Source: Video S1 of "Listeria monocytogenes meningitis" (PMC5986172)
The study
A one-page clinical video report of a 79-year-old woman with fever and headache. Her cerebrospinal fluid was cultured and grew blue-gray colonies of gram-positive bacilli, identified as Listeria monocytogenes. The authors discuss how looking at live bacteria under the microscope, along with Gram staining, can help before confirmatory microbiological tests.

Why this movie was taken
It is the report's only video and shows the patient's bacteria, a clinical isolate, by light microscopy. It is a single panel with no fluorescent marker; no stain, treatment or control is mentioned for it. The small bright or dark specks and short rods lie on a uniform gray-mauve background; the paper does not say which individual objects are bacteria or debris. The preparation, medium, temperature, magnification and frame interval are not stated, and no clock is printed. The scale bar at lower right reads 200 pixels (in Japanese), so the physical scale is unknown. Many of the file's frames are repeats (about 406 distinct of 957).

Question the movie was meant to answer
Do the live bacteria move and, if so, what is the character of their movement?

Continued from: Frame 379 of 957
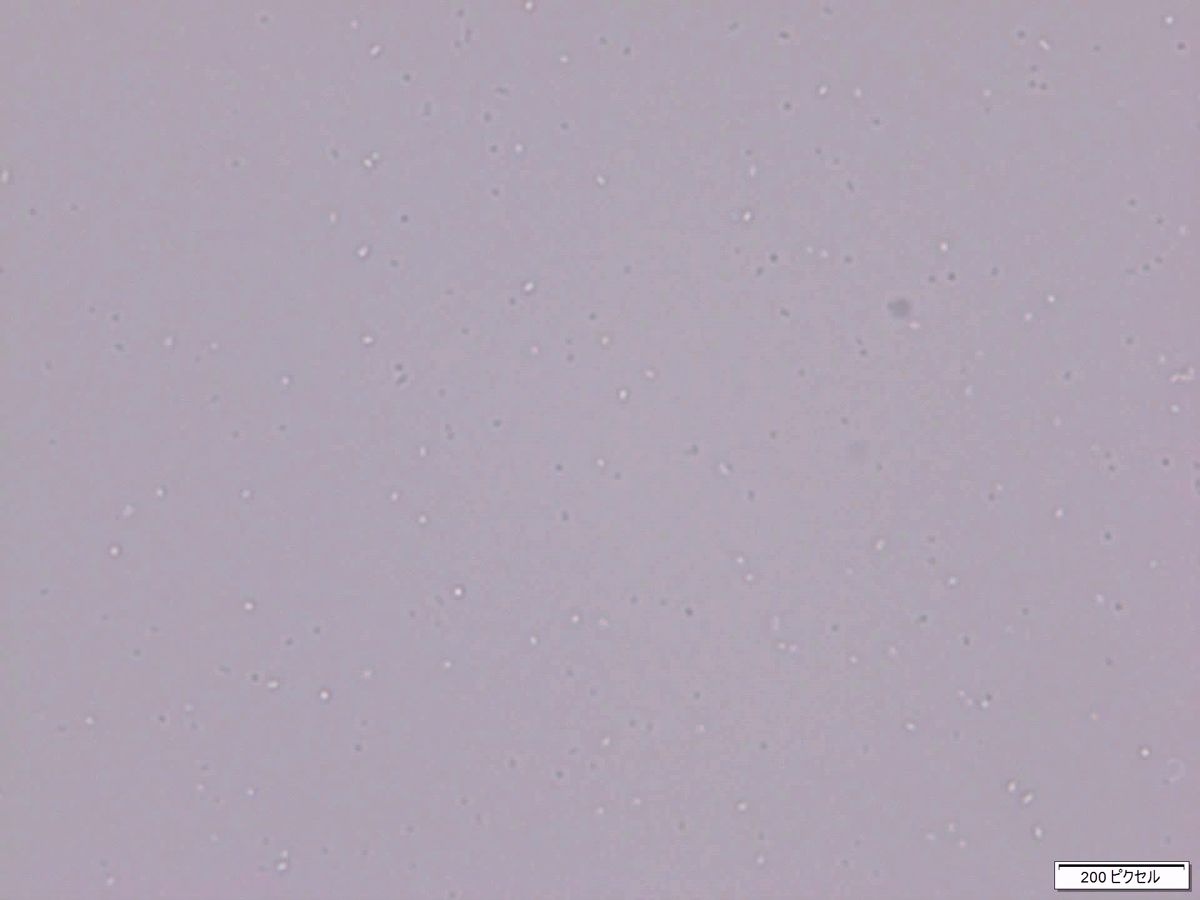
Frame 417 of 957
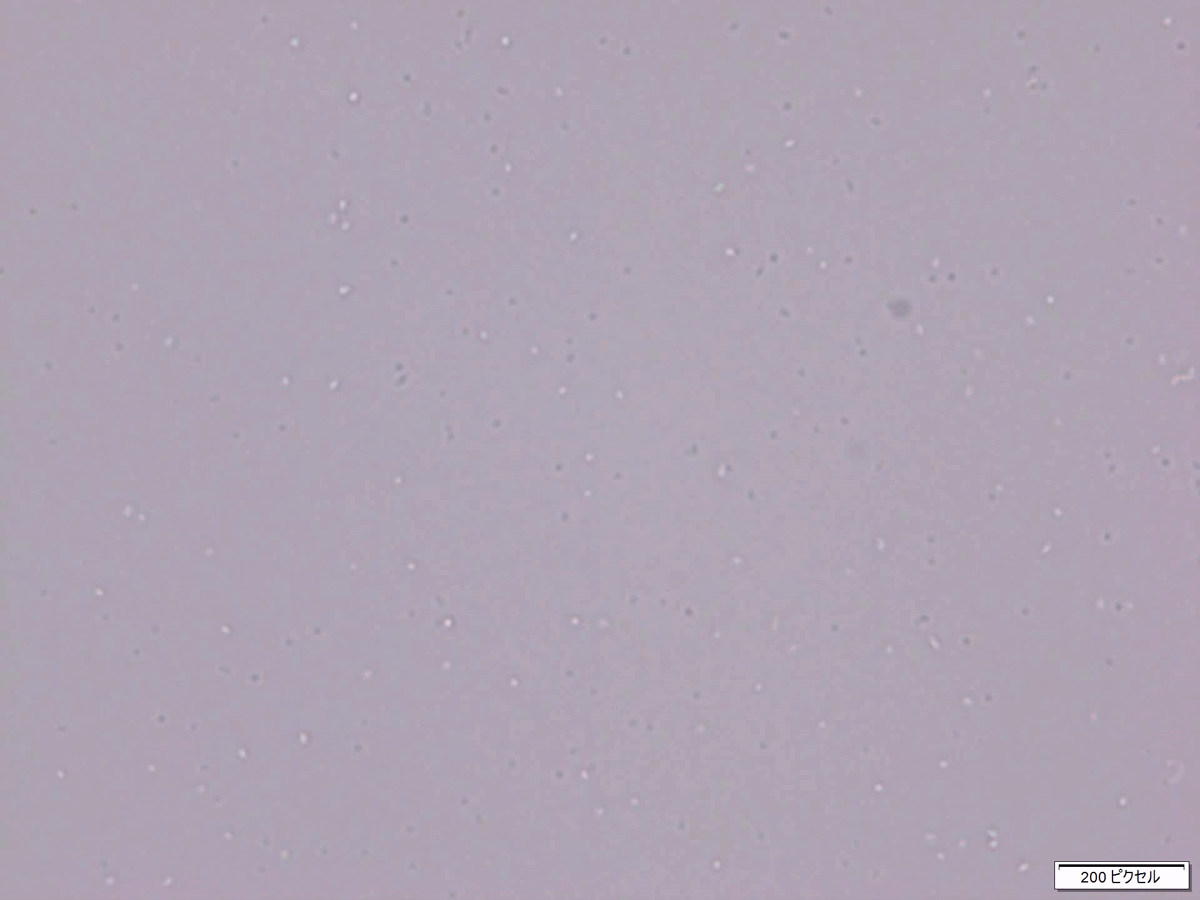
The fluid still carries the suspended cells, and its direction has shifted again. Left of centre, where sideways drift had dominated, most followed cells now move mainly toward the scale-bar edge, still veering away from the bar's side. Distant cells share this course, and the cells left of centre veer sideways more strongly in roughly the same part of the interval. Independent tumbles would not be synchronised like that, so a wavering current fits best. Path lengths again differ more than twofold, and no followed cell runs against the drift.

Near the corner opposite the scale bar, two nearly touching cells draw apart, and their arrival beside a fixed speck creates an apparent trio. Their separation could be mistaken for division, but different speeds in neighbouring fluid layers are likelier; a linked pair tilting remains possible.

The two close rods near the bar draw together until their spacing falls to under half and then reopens slightly, as the line between them turns almost upright. Each rod still points its own way, so this is a close approach of separate cells rather than one attached body turning. Weak swimming remains unresolved within the flow.

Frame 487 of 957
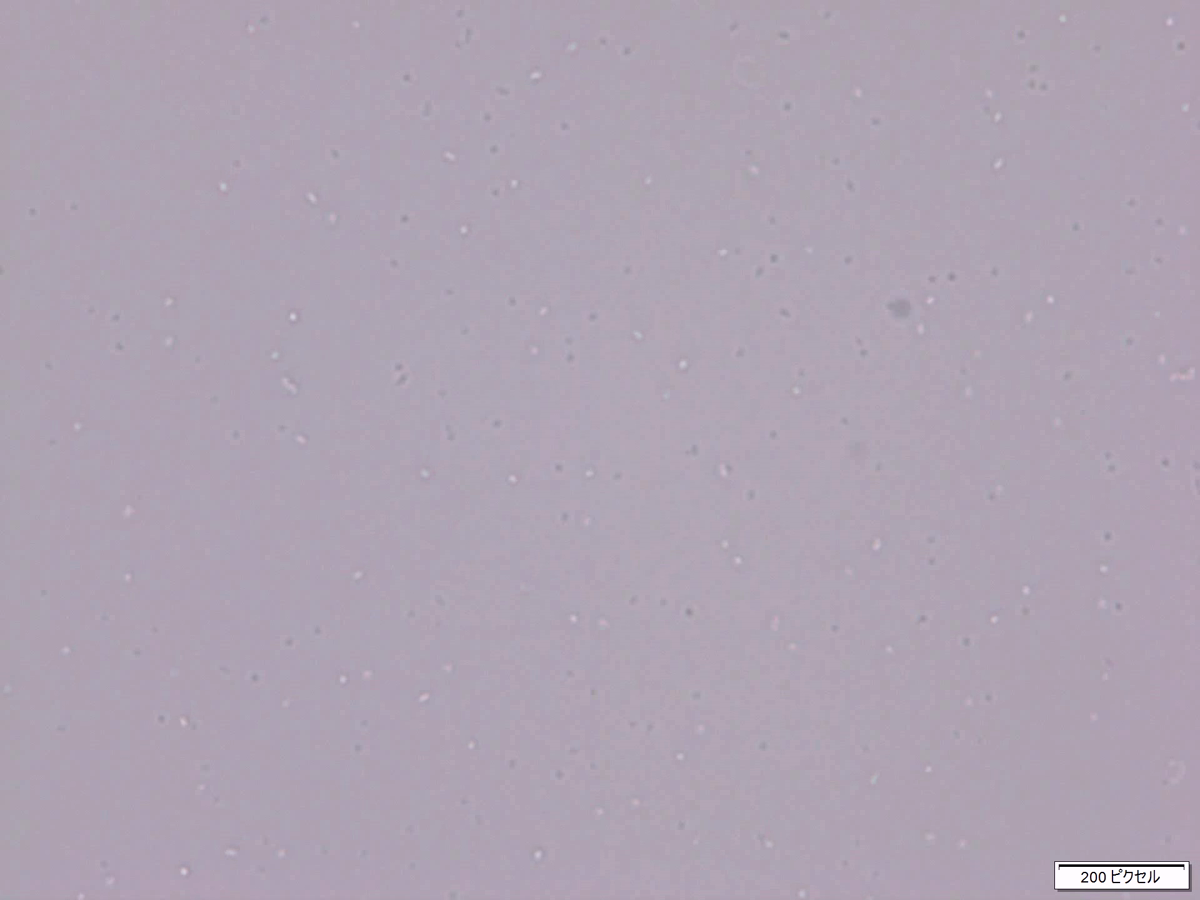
The suspended cells remain mainly passengers, drifting toward the scale-bar edge and, at differing angles, away from the bar's side, but their speeds no longer change together. In the area left of centre, one cell slows to a crawl while a neighbour, at first almost stationary beside a fixed speck, pulls away and speeds up. A current changing everywhere at once would not produce opposite trends. Probably each cell shifts between fluid layers, slower near the glass and faster away from it. Settling, Brownian motion or weak swimming could cause that shift, and the slow starter may have been held briefly at the surface. Neither cell makes a sustained run against the drift.

Encounters again imitate division: late on, a drifting cell reaches a fixed bright speck nearby and forms an apparent doublet. The trio near the corner opposite the bar has dispersed, leaving its fixed member and supporting the passing-cell reading. The two close rods near the bar stay near each other, each still turning separately, until drift carries them out past the field's edge. Sharing a fluid layer would keep separate cells together like this, so their closeness is not evidence of attachment.

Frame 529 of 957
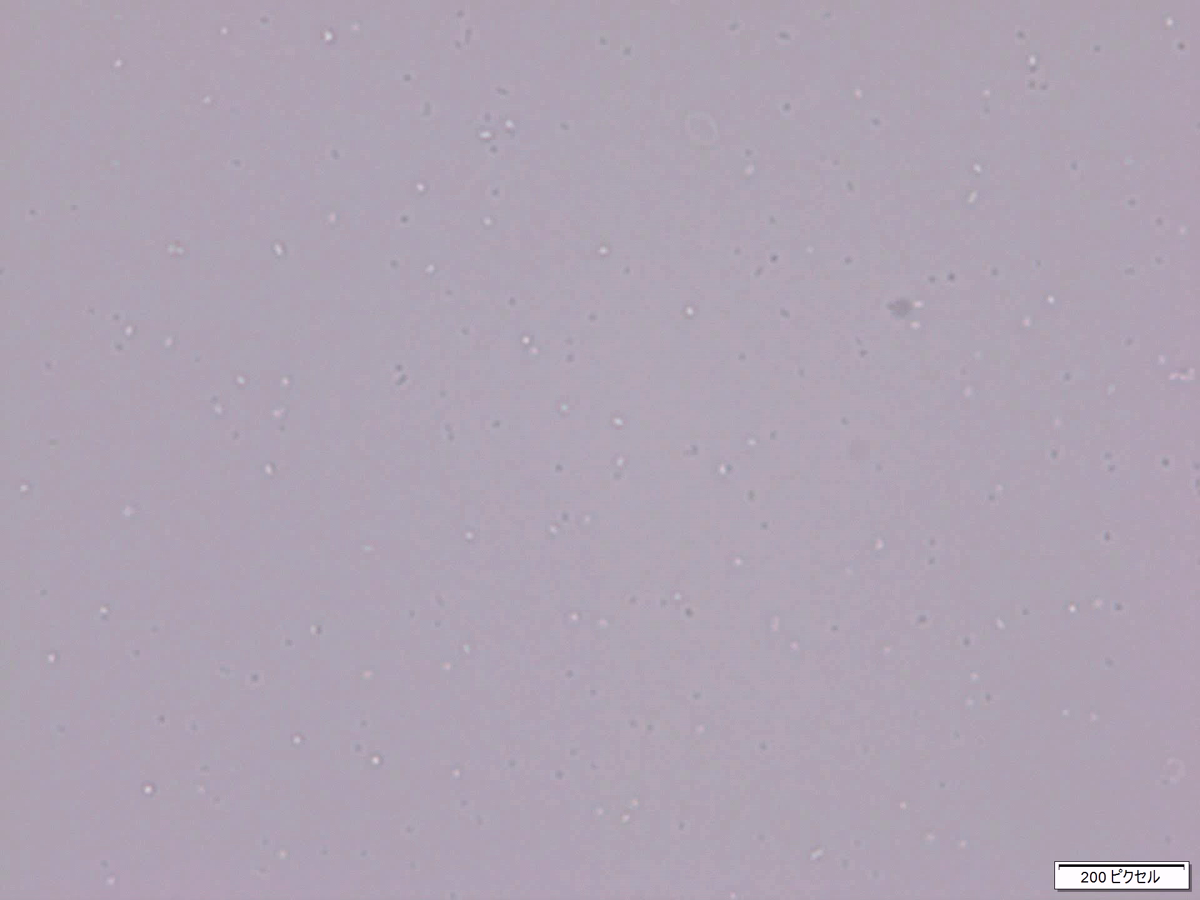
The current still carries the suspended cells toward the scale-bar edge and away from the bar's side, and it makes a sharp swing on the way. Cells in both halves of the field first head mainly toward the bar's edge, then all turn strongly sideways for a short stretch, and begin to turn back. Such a brief, field-wide turn must come from the fluid, because flagellar tumbles would not be synchronised across so many distant cells. The bend is not identical everywhere: in the lower area away from the bar one slower cell turns late and another holds a nearly constant oblique course. Different fluid layers and Brownian motion could explain that spread. The slowest cell creeps mostly sideways and covers about a fifth of the distance of the fastest, probably because it lies near the glass. None makes a sustained run against the drift.

The apparent doublet formed earlier now comes apart. One member moves on while the bright speck stays in place, confirming a passing encounter rather than division or lasting adhesion.

A drifting rod nearby swings its long axis and ends compact, as if tipped on end, while its path continues with no burst of speed. Shear or rotational Brownian motion still suffices, though weak swimming is not excluded.

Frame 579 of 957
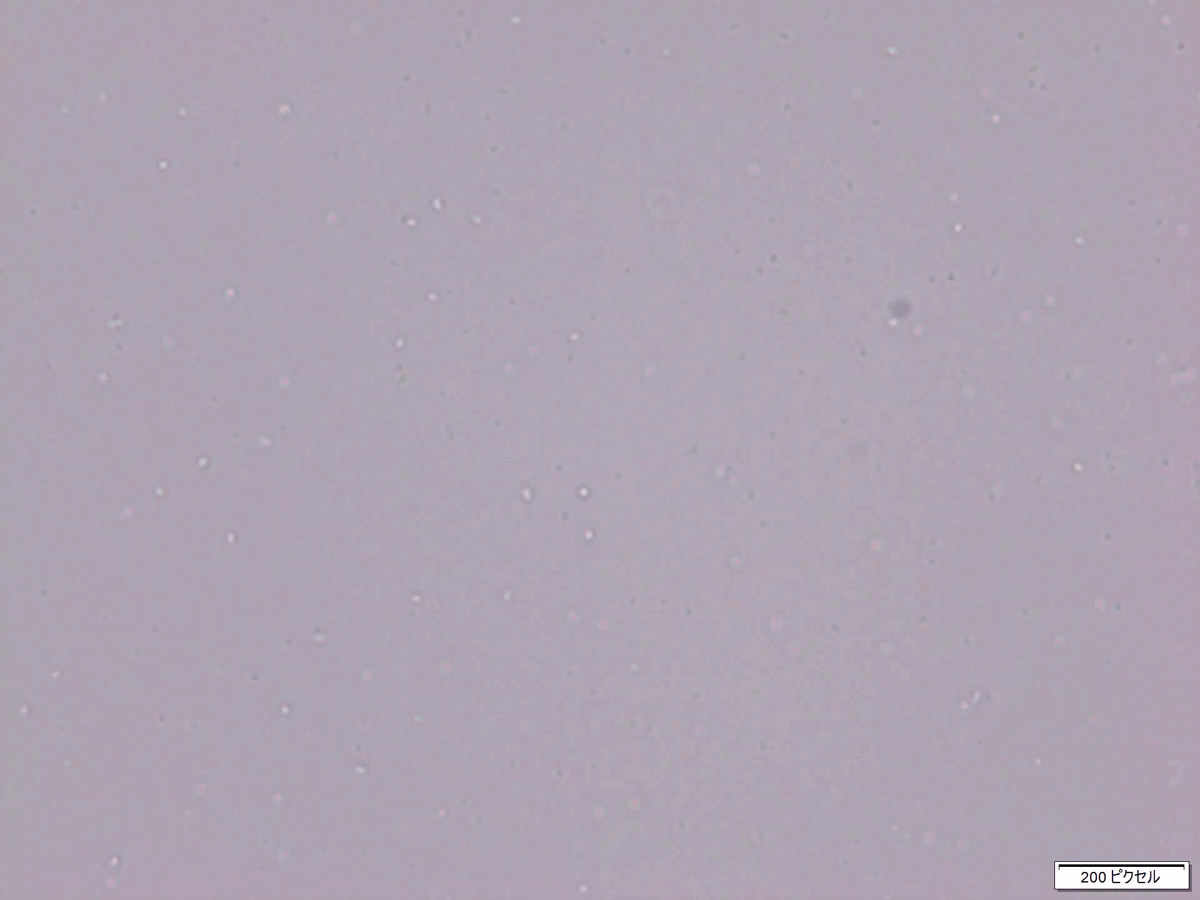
The current still carries most suspended cells toward the scale-bar edge and away from the bar's side, but one cell departs briefly from that shared direction. In the lower area away from the bar, it first drifts obliquely, then speeds up toward the edge while shifting back toward the bar's side by roughly a cell length, and finally resumes the common course. Several cells higher in this area turn more strongly the other way at that time, so a uniform change in current cannot explain it. Brownian motion plus a move into faster fluid probably does. A weak swimming bout remains possible, but this cell never reverses the main drift. Its slower neighbour creeps sideways for most of the interval, covering only about a quarter of the fastest cells' distance, as expected near the glass. A small bright cell crosses the fixed dark smudge and emerges beyond it, so it was not captured there.

At the very end the focal plane jumps. Most fixed specks, bright and dark, blur together across the field, while many drifting cells stay sharp. The fixed specks therefore lie mostly in another plane from the drifting cells, as adherent cells or debris on the glass would, and not on the camera. If so, their stillness does show that the stage is not moving.

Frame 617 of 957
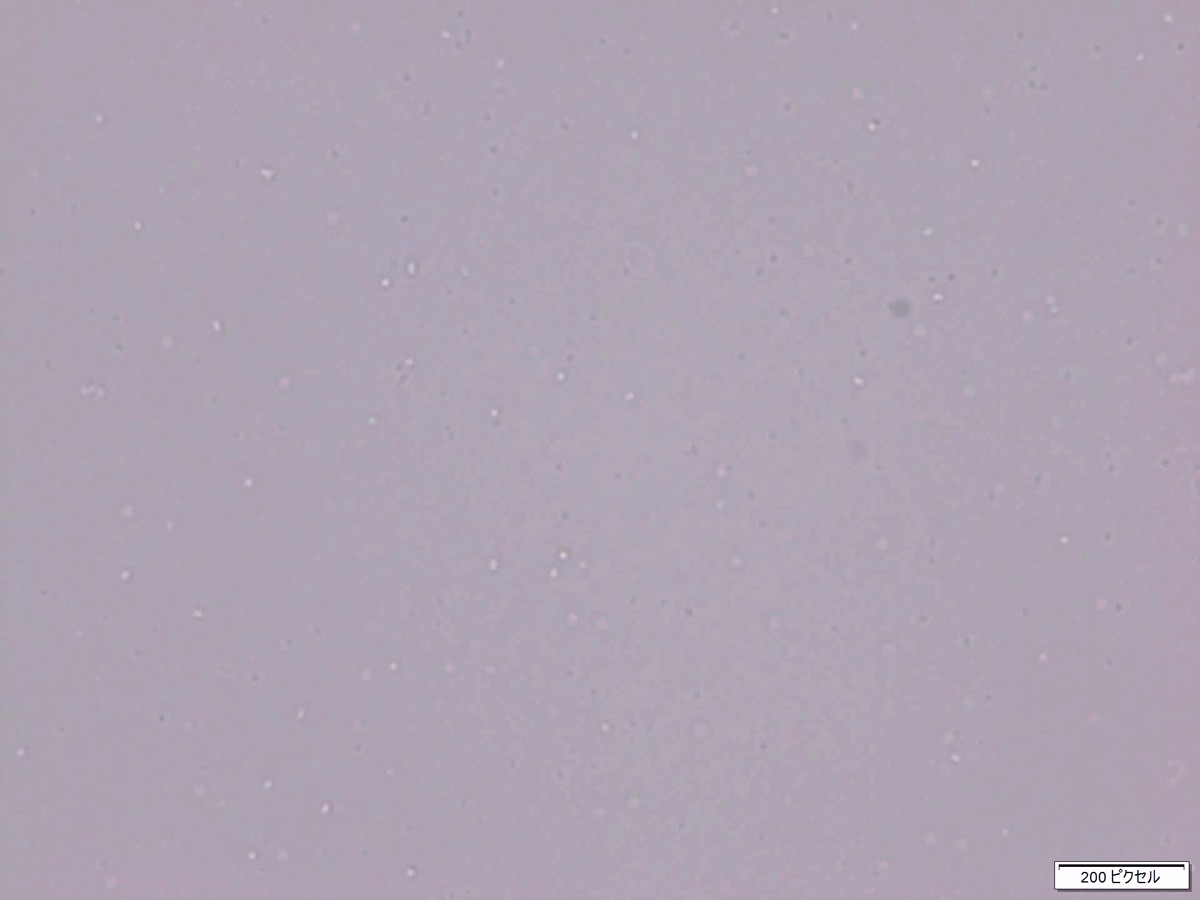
The current still carries the suspended cells toward the scale-bar edge and away from the bar's side, now on a steadier course and faster. The focus stays at its new depth: the fixed specks remain pale and blurred while drifting cells are sharp. The view now probably favours cells farther from the glass carrying those specks, where fluid should move faster. Typical drift is about 40% faster than just before the shift, but cells followed across it also speed up by about a quarter, so the current itself has probably quickened too.

In the lower area away from the bar, most followed cells cover similar distances along nearly parallel oblique paths, as passengers in similar fluid layers should. Two cover only a little over half that distance, probably because they lie in slower fluid. Long and short steps come roughly together across cells, but repeated frames in the file could produce that, so I would not read it as a pulse of swimming.

One bright cell fades as it travels, probably by leaving focus. A neighbouring rod swings from near upright to near level without a burst of speed, so shear or rotational Brownian motion suffices.

Near the centre, a faster cell closes on a slower one ahead, halving their gap. This needs no attraction or chemotaxis, only unequal drift. No followed cell makes a sustained run against the flow, though weak swimming remains unresolved.

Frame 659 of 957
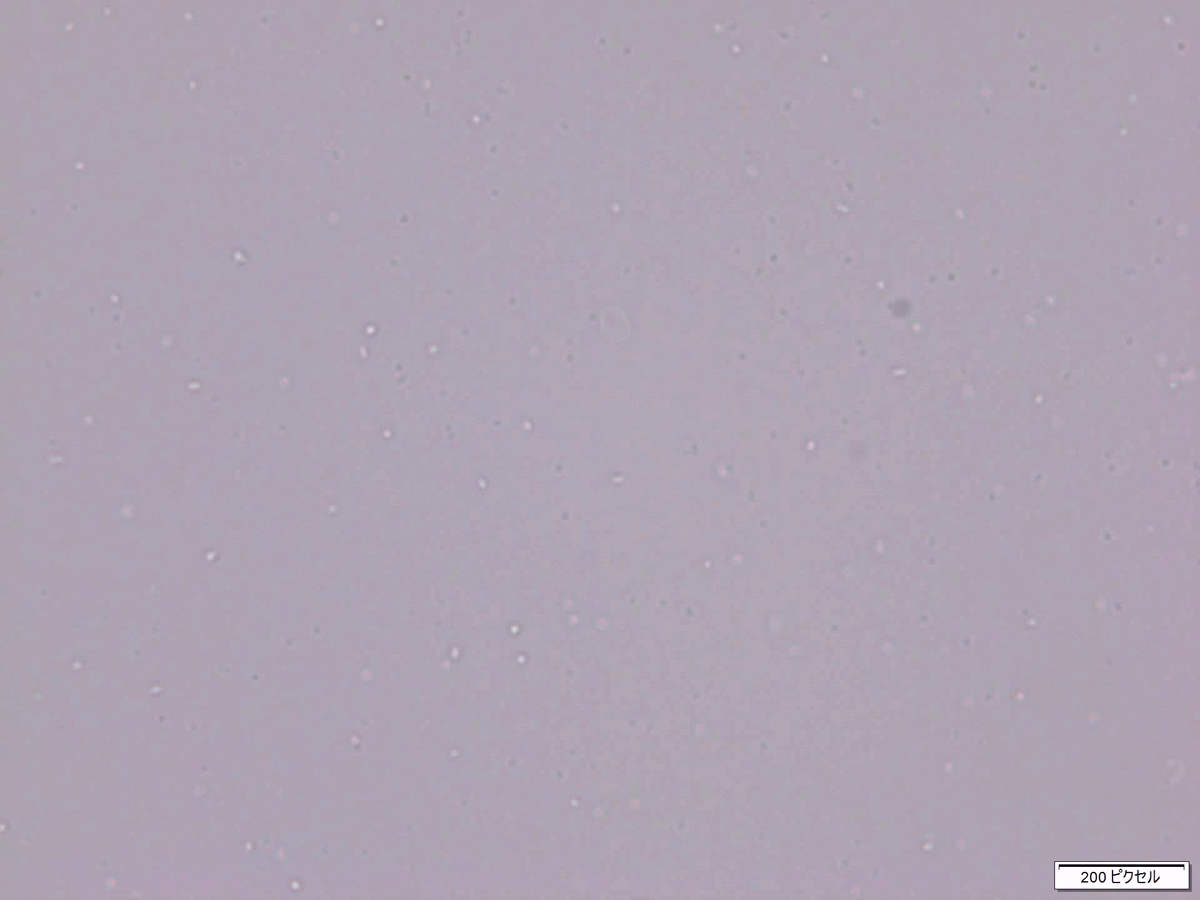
The current still carries the suspended cells toward the scale-bar edge and away from the bar's side, with cells across the field covering mostly similar oblique distances. Their timing differs: in the lower area away from the bar, one cell starts slowly, brightens and speeds up, while a neighbour starts fast and slows. Opposite trends again suggest cells shifting between fluid layers, and the brightening fits a change of depth. Weak swimming could also move them between layers, but neither cell reverses or turns sharply.

The cells that had closed together near the centre, if I match them correctly, now draw apart as the line joining them swings past upright. That favours a passing encounter over attraction or attachment.

By contrast, a faint two-lobed body near the side edge tilts and then levels while staying together. It is probably two unseparated cells, or one longer rod, turning in shear; its rotation needs no motor.

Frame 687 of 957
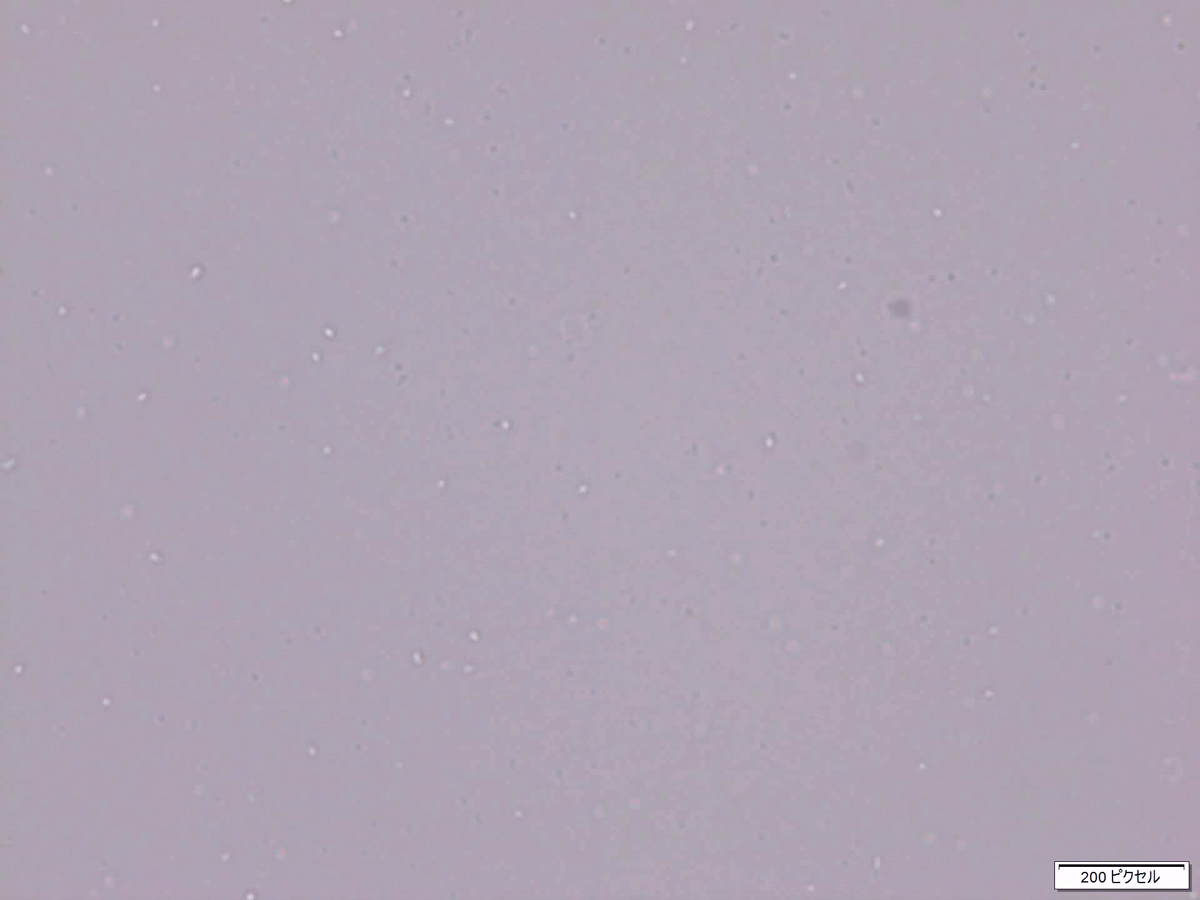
The current still carries the suspended cells, but it has swung: they now travel mainly away from the bar's side, with little progress toward the scale-bar edge. In the lower area away from the bar, several followed cells shift toward that edge early, run almost purely sideways through the middle, then dip slightly again at the end. Because separate cells share this timing and distant cells share the new heading, a wavering current fits better than independent tumbles.

One fading cell in the same area is an exception. It creeps only about a fifth as far as its neighbours and shifts slightly back from the scale-bar edge. Brownian motion in slow fluid near the glass could do this, and the fading suggests a change of depth. The step is too small to show swimming, though feeble propulsion is not excluded.

Nearby rods keep swinging their long axes while drifting, with no burst of travel after the turns, so shear or rotational Brownian motion still suffices.

